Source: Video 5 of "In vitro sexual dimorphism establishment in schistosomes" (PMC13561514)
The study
The authors take cercariae (the larvae shed by snails) of the human blood fluke Schistosoma mansoni, NMRI strain, remove their tails mechanically, and culture them long term at 37 °C. They compare medium containing foetal bovine serum with medium containing human serum, and follow growth, feeding, cell proliferation and sexual development. The species has separate, genetically determined sexes (female ZW, male ZZ).

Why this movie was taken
It shows live worms raised entirely in culture, about 80 days old, with males and females kept together. The text indicates human serum medium at this age, though the caption does not name the serum. Washed human red blood cells are added to the medium as food; the paper describes hemozoin, a dark pigment from digested haemoglobin, in the gut of worms that feed on them. The view appears to be plain bright-field, a single panel with no fluorescent marker. Frame interval and scale are not given, and no clock is printed.

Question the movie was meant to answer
How do culture-raised male and female worms behave and position themselves relative to each other?

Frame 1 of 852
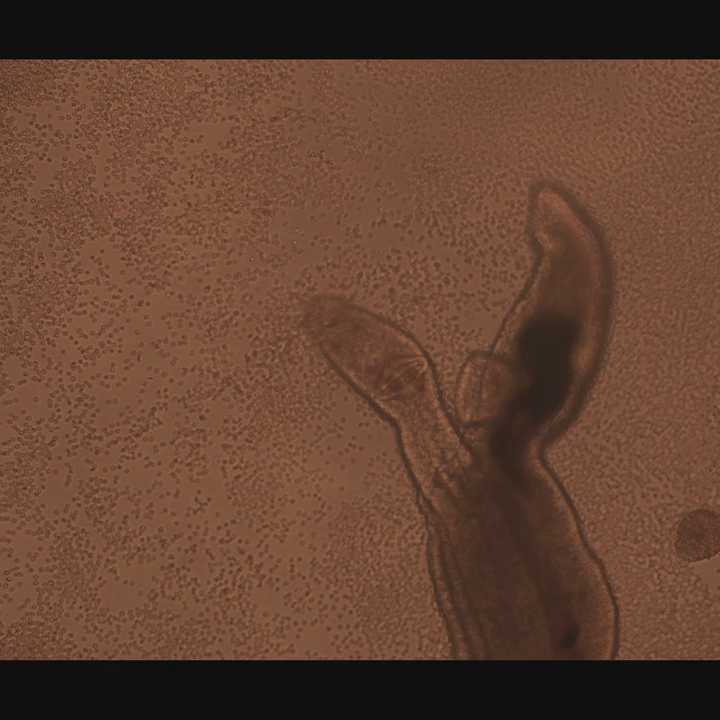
Schistosomes live as paired blood flukes. The male's muscular body folds along its ventral side into the gynaecophoral canal, which holds the slimmer female. In infections of mammals, this contact drives the female's reproductive maturation. Each worm has an oral sucker around its mouth and a ventral sucker for gripping, and its blind gut digests red cells and detoxifies the haem as hemozoin. The movie asks whether worms that have never been inside a host still position themselves this way.

Two worms appear to be closely associated already: two front ends diverge from what looks like a shared, thick trunk, and parallel edges along one side of it could be folded body wall. The slimmer front end contains a cup with radiating striations, probably sucker muscle, while a rounded cup between the two is probably a ventral sucker, though its owner is unclear. The stouter worm has probably fed on the red cells around it, since a dense dark mass fills its foregut region and continues backward, consistent with ingested blood and hemozoin; thick overlapping tissue may add to the darkness.

The broad body suggests a male holding a slender female, but one frame cannot settle the sexes or separate true embrace from overlap. Coordinated movement would help.

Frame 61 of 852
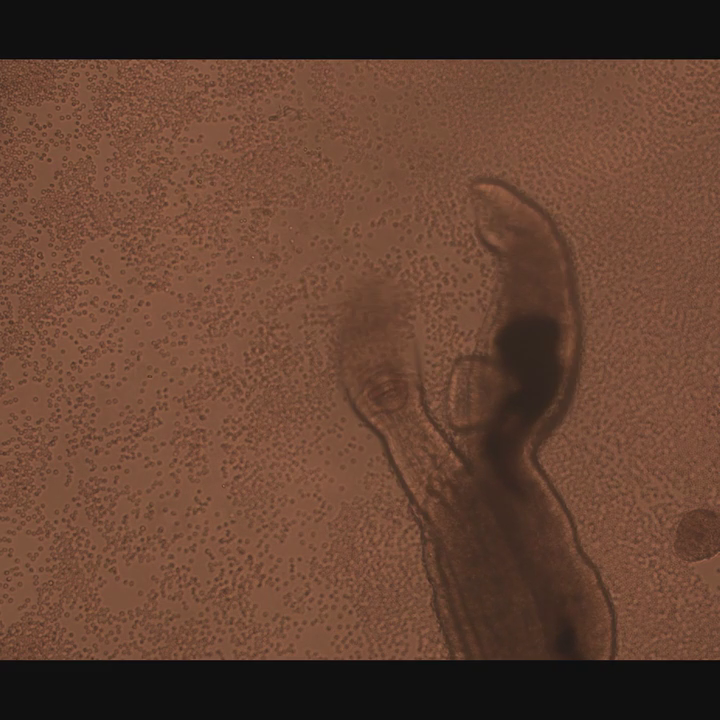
The two worms steer their front ends independently while their trunks stay together, which favours two animals held together over one branched outline or a passing overlap. The slimmer worm first bends its forebody farther away from its partner and stretches it thinner, then swings back faster, ending upright with its tip lifted out of focus: one outward excursion and return. Schistosomes have no skeleton, so this is probably longitudinal muscle shortening on one side to bend the body and circular muscle squeezing it longer, with the soft parenchyma acting as a hydrostat.

Late in the interval the stouter worm curls its head toward its partner. The rounded cup moves with it, so that is probably its ventral sucker. The slim worm's striated cup sits at the bend, well behind the tip, which suits its own ventral sucker. Neither sucker visibly grips the other worm, so the hold is probably the folded trunk, as expected of a male's canal. The front of the stout worm's meal barely shifts, but a small dark patch farther back in its trunk begins to enlarge late on. The head sweeps could be probing or feeding, but no red cell is seen being swallowed.

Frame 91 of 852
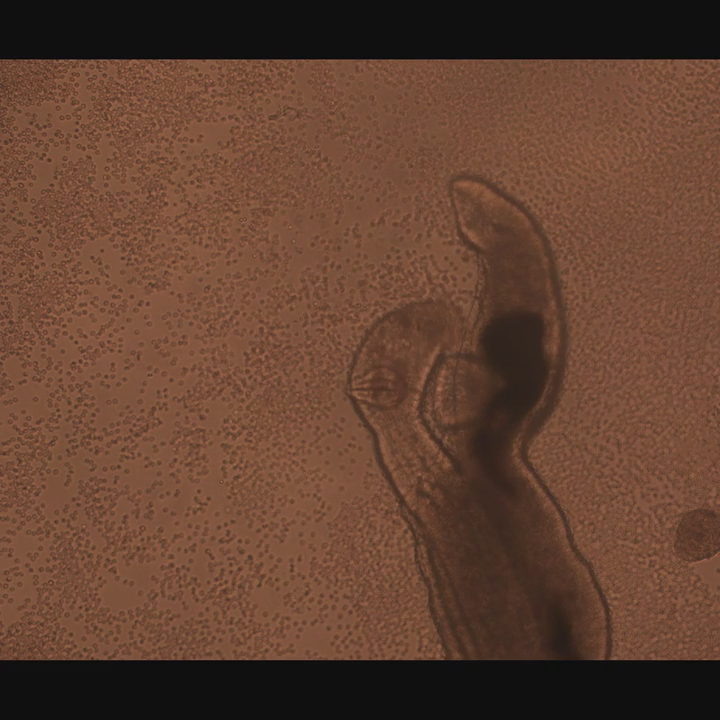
The slim worm now bends its forebody toward its partner, arching over the stout worm's ventral sucker while both trunks stay together. Its raised tip first drops toward the focal plane, then the forebody curls more sharply, becoming shorter and rounder. This probably reflects longitudinal muscle contracting on the partner's side while circular muscle relaxes, the reverse of the earlier stretch.

The stout worm's ventral sucker faces the slim worm, so the partner lies along its ventral side, where a male's canal opens. That strengthens the reading of a male holding a female, though the canal's edges are still not clear. The slim worm's own striated cup sits on the outside of the bend, with folds converging on the body edge, so its ventral surface may face away from the male.

The stout worm mostly shifts sideways with the pair. The front of its meal keeps its shape, but the dark patch farther back lengthens forward along the dorsal side of its trunk, probably as more gut content is pushed in from the hind body. The curl brings the worms closer, but neither attachment by a sucker nor swallowing is visible.

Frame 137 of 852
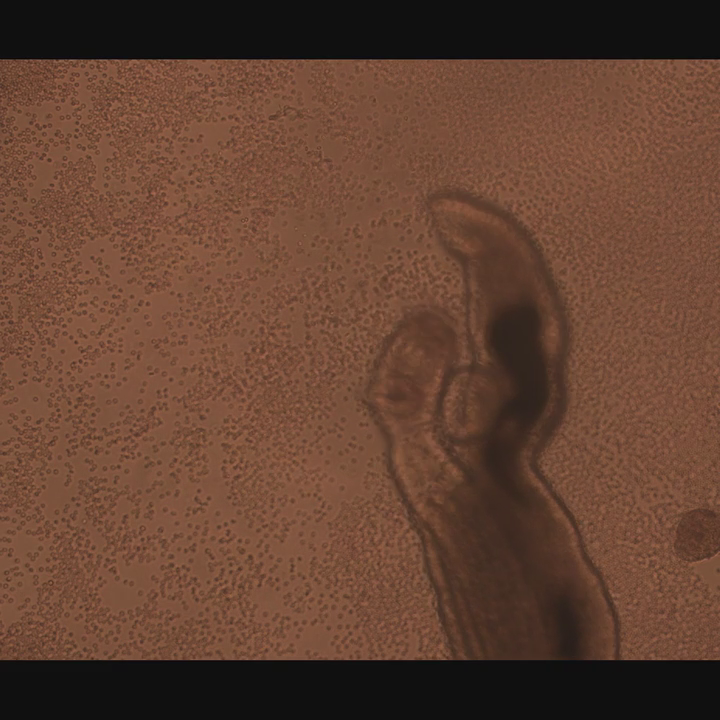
The slim worm tightens its curl until its head lies over the edge of the stout worm's ventral sucker and reaches the partner's inner body edge, then withdraws as the stout worm curls in turn. The trunks stay together throughout. The overlap is brief and the two may lie at different heights, so contact is likely rather than certain. Late on, the slim forebody quickly slides back off the sucker, narrows and tilts out of focus, opening a gap. The folds at its own striated cup fade too, through relaxation or defocus.

The stout worm's tip first lifts out of the focal plane, then arcs toward its own ventral side, probably through longitudinal muscle shortening there.

The stout worm's dark meal becomes narrower and rounder at its front, its first clear change of shape there. The gut wall may be squeezing it, but a slight roll of the body could look the same. Meanwhile the dark patch in the trunk keeps growing forward and then stalls, which suggests that gut content is collecting there. The heads' brief closeness without any visible sucker grip again suggests that the trunks, rather than the heads, hold the pair together.

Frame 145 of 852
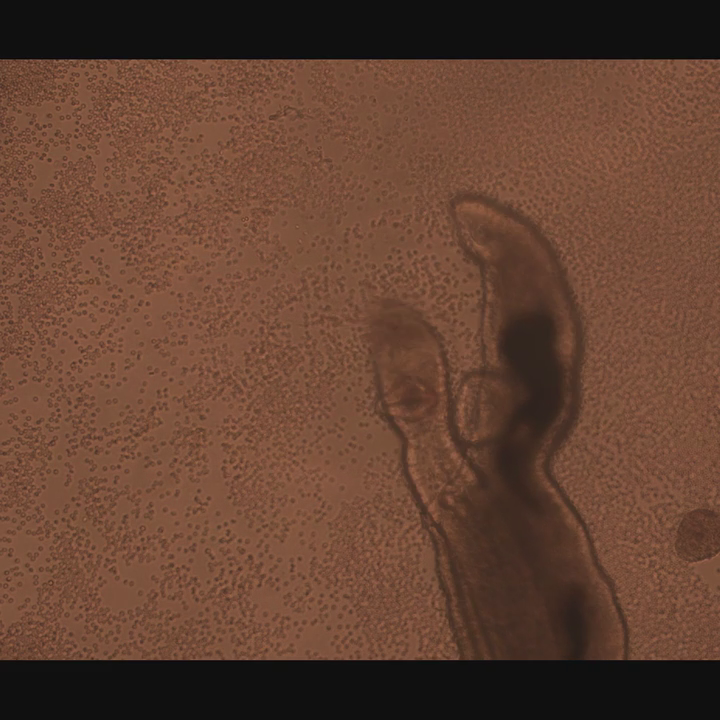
The slim worm keeps unwinding its curl, extending its forebody upright and then swinging the tip away from its partner within a few frames. The forebody first narrows and lengthens, probably as circular muscle squeezes it while longitudinal muscle on the partner's side relaxes. Longitudinal muscle on the far side then probably tips the head outward, leaving the tip blurred by its movement and its height above the focal plane.

As it straightens, its cup reappears as a ring around a dark centre, so the earlier fading was more likely tilt or defocus than a loss of muscle tone. The ring looks like a ventral sucker turned partly toward the viewer, which implies a slight roll of the forebody; it is gripping nothing visible.

The stout worm holds its curl and shifts sideways with the shared trunk, its gut content keeping its shape. A slim worm moving freely at the front while held behind fits a female in a male's canal, but the canal's lips remain unresolved.

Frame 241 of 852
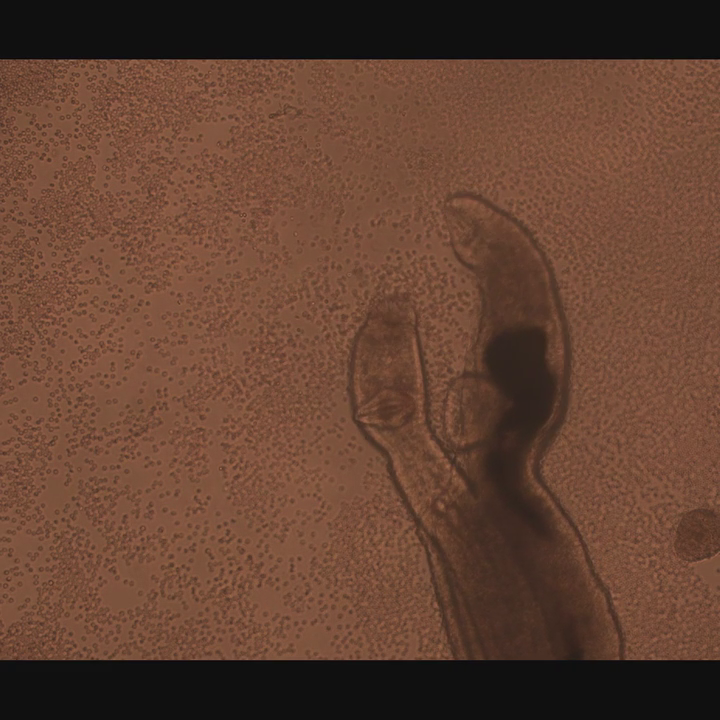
The stout worm's gut sends part of its contents forward while the slim worm completes a second out-and-back sweep. The dark patch that had collected in the stout trunk moves headward along one channel within about 40 frames and joins the rear of the front meal, covering a distance close to the trunk's own width. The trunk's outline beside it hardly moves, so contraction of the gut wall behind this bolus explains it better than a body roll. The front mass also broadens slightly, as if receiving content, though the rear of the dark column soon shrinks again and some dark material stays behind. Schistosomes have a blind gut with no anus, so digested waste must leave by the mouth (PMC4133383); no expulsion is seen here.

The slim worm swings its forebody far out from its partner and returns it upright, its base held at the mouth of the shared trunk. Longitudinal muscle on the far side probably drives the outward phase, and muscle on the partner's side pulls it back. The body's inner edge disappears into the stout trunk at the same place throughout, which strengthens the case for a female held in a male's fold. On the return, sharp folds converge from its ventral sucker to its outer edge, supporting a ventral surface turned away from the male. The sweep looks exploratory, but no feeding or grip is visible.

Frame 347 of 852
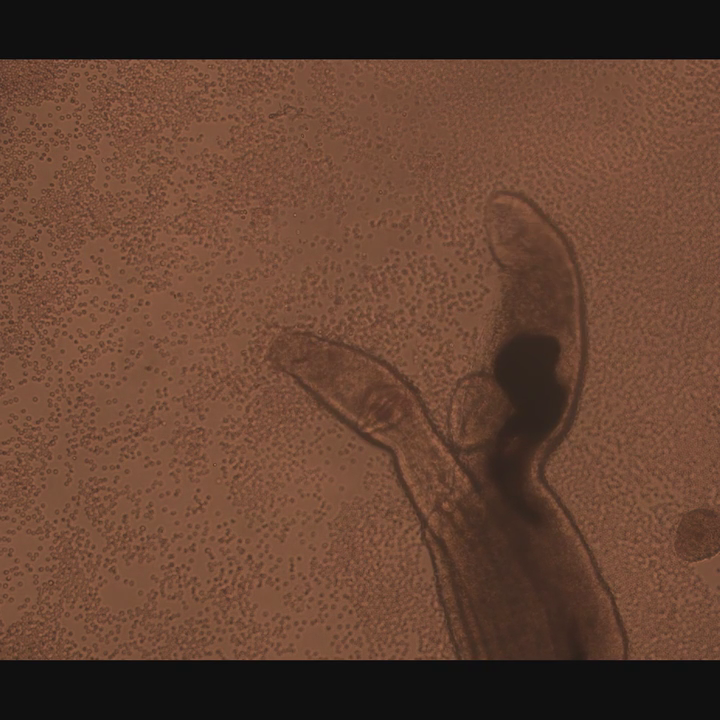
The slim worm makes a third outward sweep, so this looks like a repeated searching movement rather than an attempt to leave its partner. It stays upright for the first half of the interval, then lifts its tip out of the focal plane, swings quickly outward and lowers the tip back into focus, where it slows and stays stretched among the red cells. The bend is sharpest at its ventral sucker, with folds again converging on the inside of the bend. If that side is ventral, as suspected, the swing is a ventral flexion by longitudinal muscle there. The body behind the sucker barely moves, as expected if the trunk is held.

The stout worm loosens its curl at about the time of the swing, moving its head away from its partner. The two could be responding to each other's contact, but one coincidence cannot show that. Its ventral sucker remains unattached and its gut mass nearly unchanged. No swallowing is visible.

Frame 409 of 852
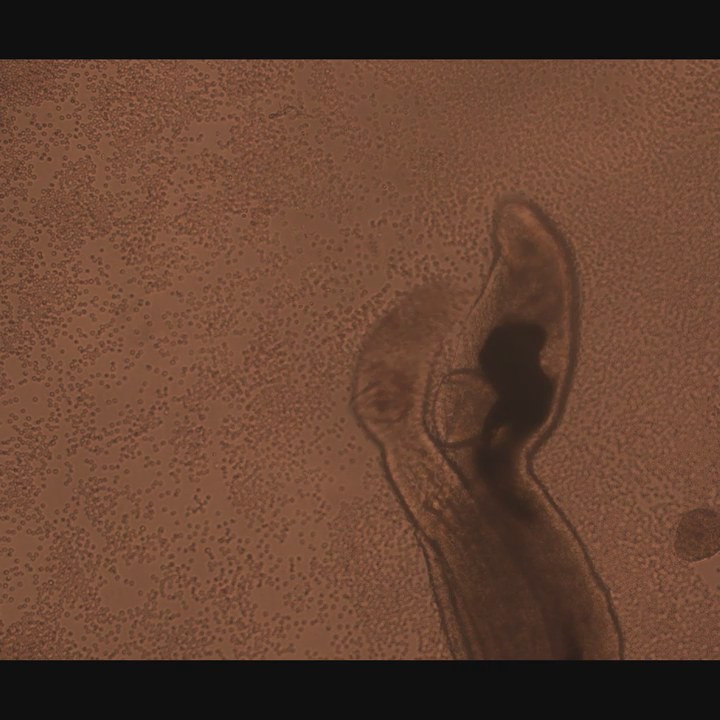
The slim worm ends its third search by returning to its partner, completing another out-and-back cycle while its trunk stays held. It pauses outstretched, then lifts its tip out of the focal plane, swings upright and curls over the stout worm's ventral sucker. The forebody shortens and thickens as it curls, probably because longitudinal muscle on the partner's side contracts while circular muscle relaxes. Its blurred tip comes close to the stout forebody, but lies at another height, so contact cannot be confirmed.

The folds at the slim worm's ventral sucker persist when that side becomes the outside of the bend. They are therefore more likely part of the sucker's rim or muscular base than wrinkles made by bending, as the last note implied.

Late on, the stout worm narrows its head, and its inner body edge and round ventral sucker sharpen, suggesting a slight forebody roll. That roll could also explain the small change in its gut outline. Neither sucker visibly grips, and no swallowing is seen.

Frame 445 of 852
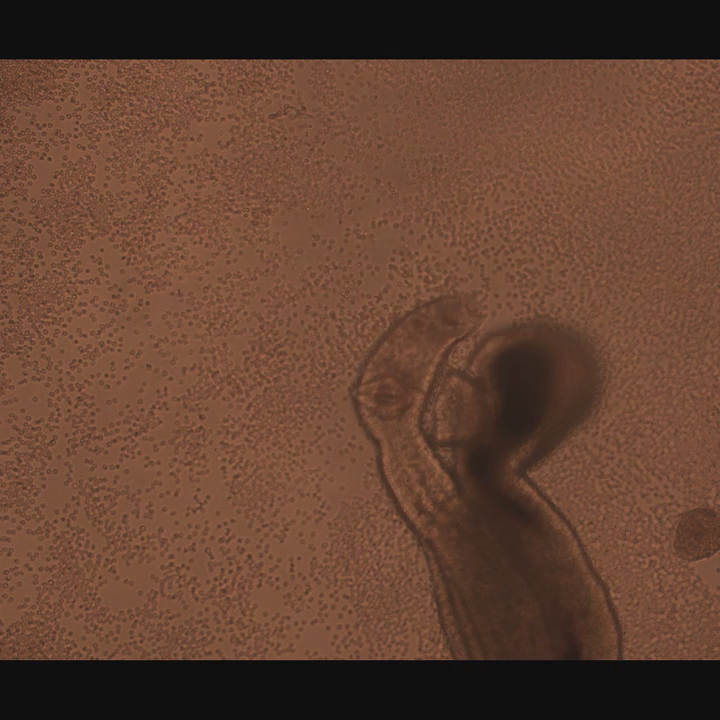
The stout worm now rears its forebody out of the focal plane and away from its partner, while the slim worm holds its curl and the joined trunks barely move. The stout tip blurs first. Its head then tilts steadily until it looks short and round, and a sharp crease forms on its outer side behind the ventral sucker. Longitudinal muscle on that side, probably dorsal, is likely shortening, perhaps along with overall contraction of the forebody.

The front of the meal changes from lobed to a smooth, blurred oval as the head tilts. Foreshortening explains this well without any gut contraction, unlike the earlier movement of a bolus along a nearly still trunk.

The stout worm's ventral sucker changes from round to angular, as expected of a cup turning side-on or its muscle tensing. It lies against the slim worm's inner edge, so contact is possible, but no tissue is visibly drawn in. The slim worm's head and sucker folds sharpen, probably as it settles into the focal plane. One worm rearing while the other stays still again shows independent steering.

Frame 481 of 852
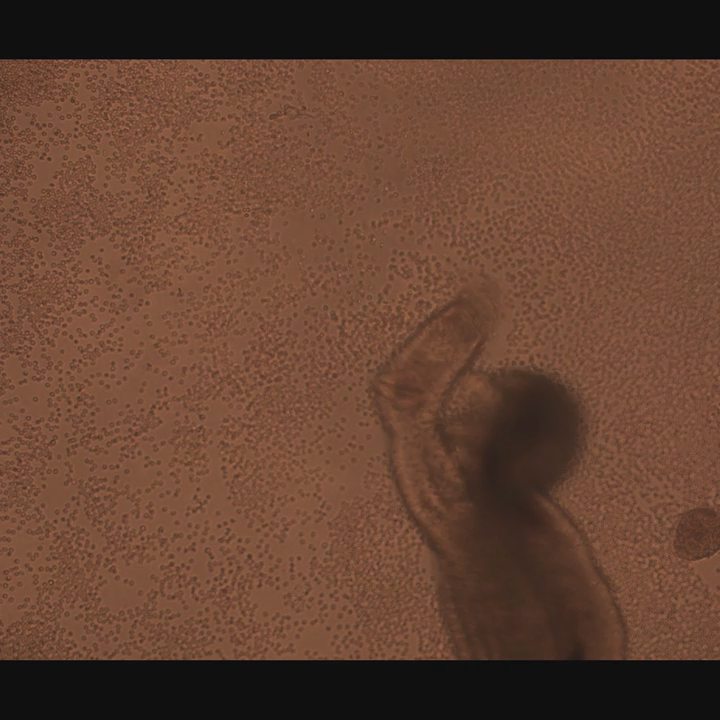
The stout worm continues rearing until its forebody is drawn into a compact ball above the trunk, and then the front of the pair lifts together. Its head first shortens gradually and holds that shape, probably through longitudinal muscle contraction combined with backward bending. The dark gut mass loses its separate outline as the whole head darkens, which fits light crossing more tissue in a body seen nearly end-on, so it is not evidence of a new meal.

The stout worm's ventral sucker stays beside the slim worm's inner edge while the head behind it rears. Contact is plausible, but no tissue is drawn in.

The slim worm holds its curl for most of the interval, then quickly straightens its forebody and shifts toward its partner. Both worms and the front of the shared trunk blur at this point while the surrounding red cells stay sharp, so the pair has probably risen off the focal plane. Rising together supports a firm trunk hold, though which worm drives the lift is unclear.

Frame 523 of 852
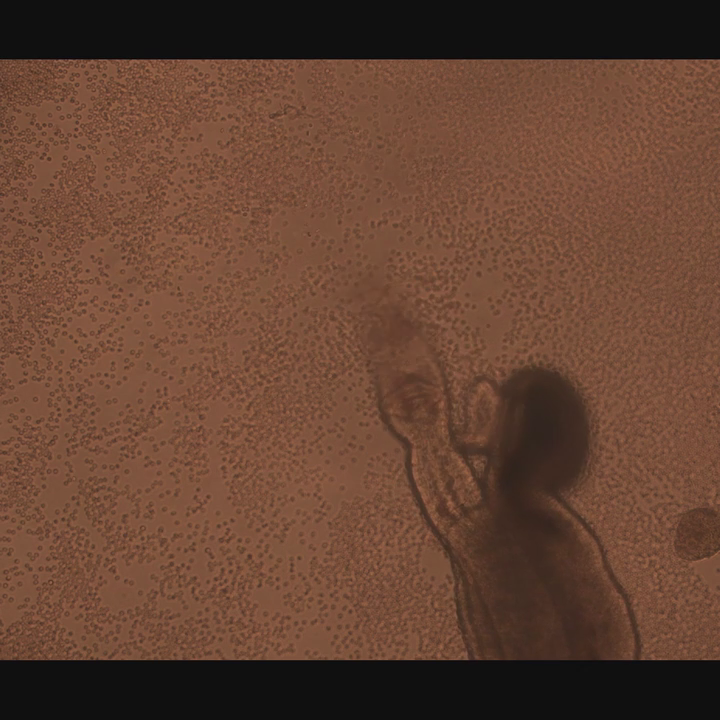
The slim worm starts another outward movement from its curl while the stout worm stays reared. Its forebody straightens a little, pauses, then swings quickly upright and away from its partner, its tip blurring as it lifts. Longitudinal muscle on the partner's side is probably relaxing as the far side shortens. Behind its ventral sucker, the slim body narrows into a neck with sharp lengthwise folds.

Those folds end at a curved border where the neck enters the trunk. This could be the lip of the stout worm's canal, the clearest hint yet of a male's fold around a female.

The stout head stays dark and compact. As the slim worm pulls away, the stout worm's ventral sucker appears as a pale cup in profile, and a narrow dark strand bridges the gap beside it. This may be sucker rim or body wall touching the partner, but overlap is possible and no tissue is visibly drawn in. The trunk edges sharpen early on, so the joint lift was brief.

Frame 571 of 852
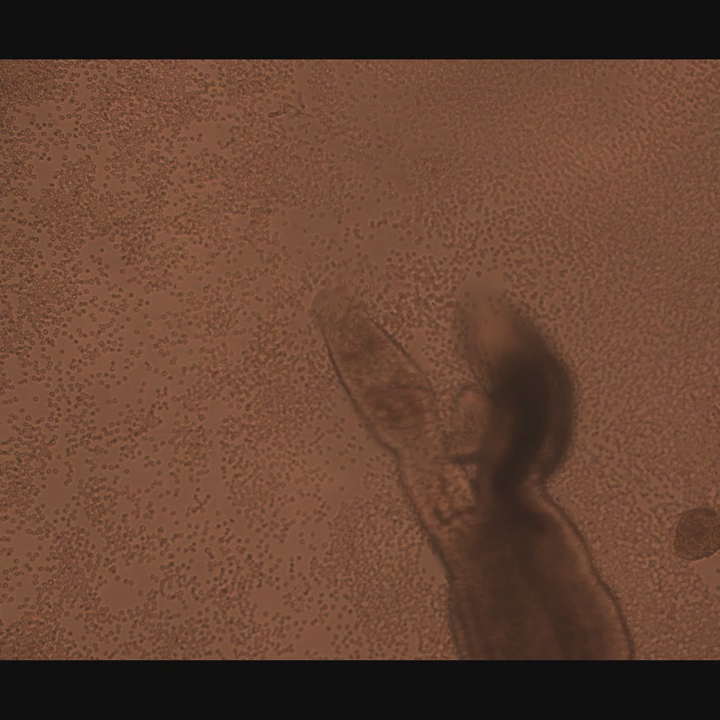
The stout worm ends its rearing by rapidly extending its forebody, while the slim worm makes a fourth outward search. The slim worm swings away from its partner, lowers its tip into focus, then slows and holds a stretched pose before rising slightly. The stout worm stays balled up through most of this and unfolds only at the end, probably as longitudinal muscle relaxes and circular muscle lengthens the body. Its dark content spreads back into a curved column behind a pale, blurred tip, confirming that the compact darkness came largely from viewing a folded head end-on.

The narrow strand beneath the stout worm's ventral sucker persists through both movements and stays with the stout worm. It is therefore more likely sucker rim or stalk than a bridge of pulled tissue, though light contact remains possible.

The slim worm's neck folds become wavy and bunched just outside the presumed canal lip, probably because its neck shortens against a held trunk. Late on, both worms blur while the nearby red cells stay sharp, suggesting that the stout worm's extension moves the joined pair.

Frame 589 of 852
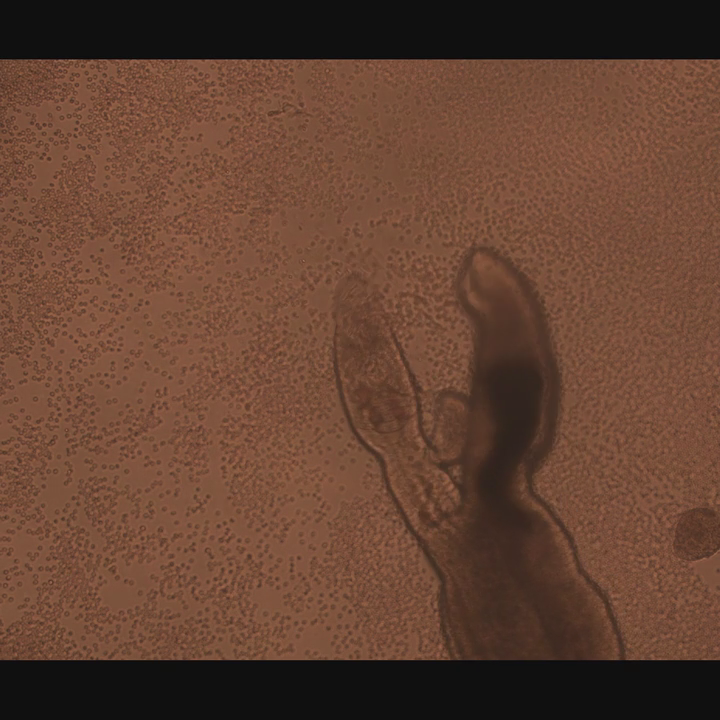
The stout worm completes its extension, going from a folded ball to a long, gently curved forebody and lowering its tip into focus. Most of the lengthening and refocusing comes early and then slows, as expected if circular muscle squeezes a relaxing body. A pale notch at the tip, facing its partner, is probably the oral sucker opening ventrally.

With the body straighter, the dark gut content ends bluntly just ahead of the ventral sucker, leaving a pale region in front. The schistosome oesophagus normally opens into the intestine near there, so the meal probably lies in the intestine, rather than the foregut as first suggested.

The slim worm begins returning from its fourth search, lifting its tip out of focus and swinging it nearer upright, its neck still bunched. Its inner edge now curves beneath the stout worm's ventral sucker and meets the narrow strand. The strand may therefore include the slim worm's own body edge, making contact more plausible, though no suction is visible.

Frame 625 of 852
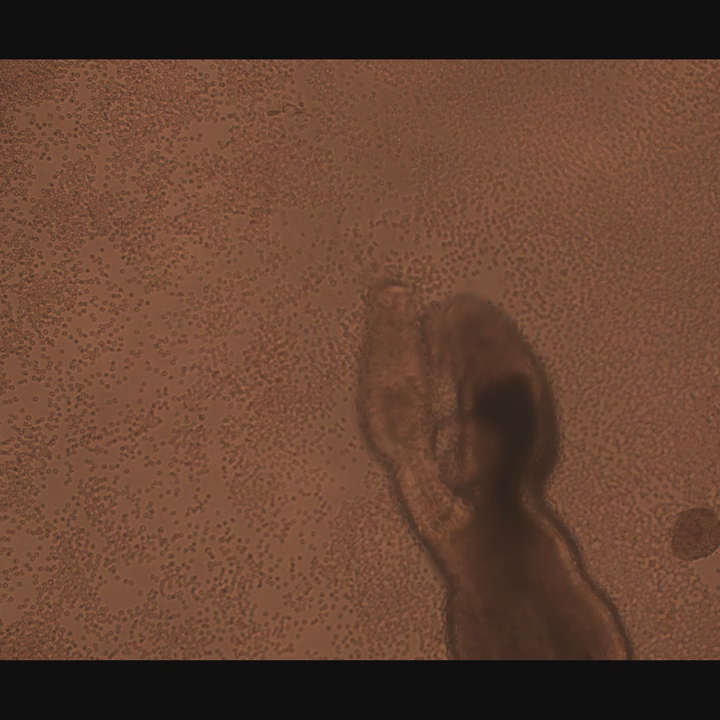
The two worms bring their forebodies together, closing the gap that the slim worm's fourth search had opened. The stout worm first lifts its newly extended tip out of the focal plane, hiding the notch of its probable oral sucker. It then curls toward its partner, slowly at first and faster near the end, shortening and broadening as longitudinal muscle probably contracts on its ventral side. Its blurred head reaches the slim worm's inner edge, but the two may overlap at different heights. The dark gut column also shortens, as bending and tilt alone could explain.

The slim worm completes its return to upright. Its blunt tip comes into focus with a curved rim around a pale hollow, probably its oral sucker, while its ventral sucker and neck folds blur. The forebody has therefore probably pitched, tip down and middle up. The mouth now lies among red cells, and faint streaks beside it suggest that some are being disturbed, but no cell is seen entering. The trunks remain together throughout.

